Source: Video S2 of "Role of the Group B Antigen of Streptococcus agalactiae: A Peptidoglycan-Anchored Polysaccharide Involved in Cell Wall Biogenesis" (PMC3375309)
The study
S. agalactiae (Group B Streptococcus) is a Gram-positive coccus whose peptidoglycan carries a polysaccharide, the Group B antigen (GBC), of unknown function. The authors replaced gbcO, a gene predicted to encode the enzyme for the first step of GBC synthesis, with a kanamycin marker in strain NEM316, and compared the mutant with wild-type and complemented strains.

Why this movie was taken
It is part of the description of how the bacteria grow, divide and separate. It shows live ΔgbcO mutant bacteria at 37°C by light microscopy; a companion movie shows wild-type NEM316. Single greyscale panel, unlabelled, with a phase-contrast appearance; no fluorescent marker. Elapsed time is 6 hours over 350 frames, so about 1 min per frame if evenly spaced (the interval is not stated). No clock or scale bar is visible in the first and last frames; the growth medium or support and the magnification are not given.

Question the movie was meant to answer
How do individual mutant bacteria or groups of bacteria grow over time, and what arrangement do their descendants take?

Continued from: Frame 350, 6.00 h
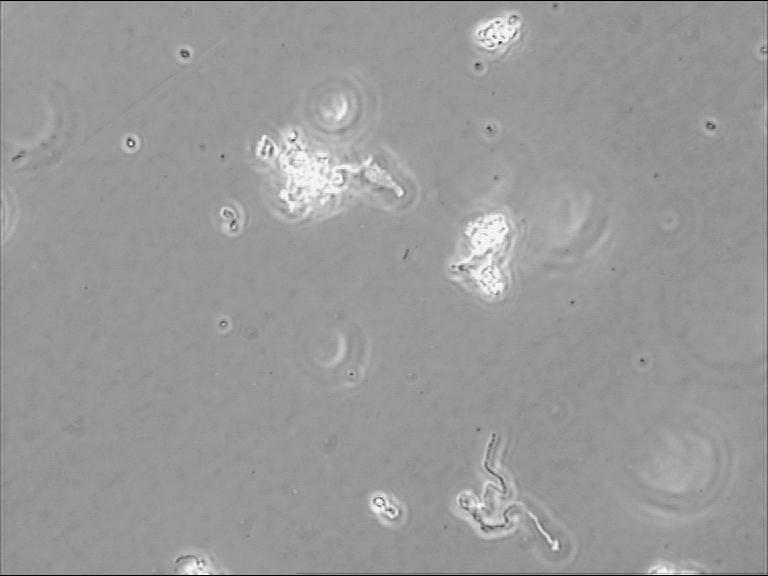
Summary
Streptococci build new peptidoglycan at midcell septa, and hydrolases cut the shared wall to release daughters. In these ΔgbcO cells, which should lack the Group B antigen, growth continued for six hours while the progeny stayed attached. The isolated chain roughly doubled in length by 2.05 h and nearly quadrupled by 3.66 h. By 6.00 h its traceable path was about seven times the original, though blur makes this a rough figure; a doubling time near two hours fits throughout. It kinked by 1.5 h, snapped into a sharp hinge at 2.25 h, buckled again at 4.80 h and formed a middle loop after 5.1 h.

The long chain beside a clump folded into a hairpin and zigzag by 3.5 h, then packed into an expanding clump. The right-angled chain folded against its clump at 3.01 to 3.04 h; its two masses swung together near 4.8 h, opened into two lobes at about 5.06 h, and one lobe coiled tightly by 5.67 h. The uppermost clump hardly spread in the first two hours, then enlarged by roughly three quarters without shedding cells. Probably, wall insertion along attached chains builds compression, weak junctions or surface contacts yield, and chains coil into clumps.

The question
The movie answers this partly. Mutant chains grow mainly along their axis, and their descendants remain joined as bent chains, loops and dense clumps, with no clear daughter release. The isolated chain shows this best (0.00, 2.05, 3.66 and 4.81 h). The other two chains show folding into clumps, especially at 3.66, 4.81 and 6.00 h, and the lobe that coils at 5.28 to 5.67 h shows it directly.

The growth of individual bacteria is not answered, because cocci and septa are rarely resolved. Clumps were present at the start, so their origin was not seen. The companion wild-type movie shows the contrast: its chains also kink and some tangle, but bent chains break within minutes into separate short pieces, and such pieces accumulate in the field. One wild-type chain doubled in about 1.3 h. Losing gbcO therefore probably hinders separation and perhaps slows growth, but this rests on one movie per strain, with some wild-type pieces possibly drifting in and frame intervals not stated; the complemented strain was not filmed here.

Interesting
First, the chains bend at discrete, often abrupt hinges, several within a minute or two. Partly cut septa could be weak points, or cells there could be misshapen; I am confident of the hinges but not their cause. Wild-type chains hinge too, and then often break, so the mutant may stop between hinging and release. Electron microscopy of bent chains, or time-lapse with fluorescent D-amino acids, could locate septa and new wall, and filming the complemented strain would test whether gbcO matters.

Second, attached chains can coil into clumps. Clumping therefore need not mean random septal planes or cell-to-cell stickiness, though both could contribute. In another streptococcus, loss of a separating hydrolase alone gives long chains and aggregates [PMC5393624]. I am fairly sure for the coiled lobe, less so for the initial clumps. Confocal imaging of stained walls could trace strands, and added hydrolase could test whether uncut walls hold them.

Third, growth is uneven among small bodies. Two near the clump and isolated chain slowly enlarge from dots into looped, two-part forms by 6.00 h, revising my impression that small bodies hardly grow, while others do not change. They may be short coiled chains growing among dead cells or debris. My confidence is moderate, and viability staining with higher-magnification time-lapse would test it.

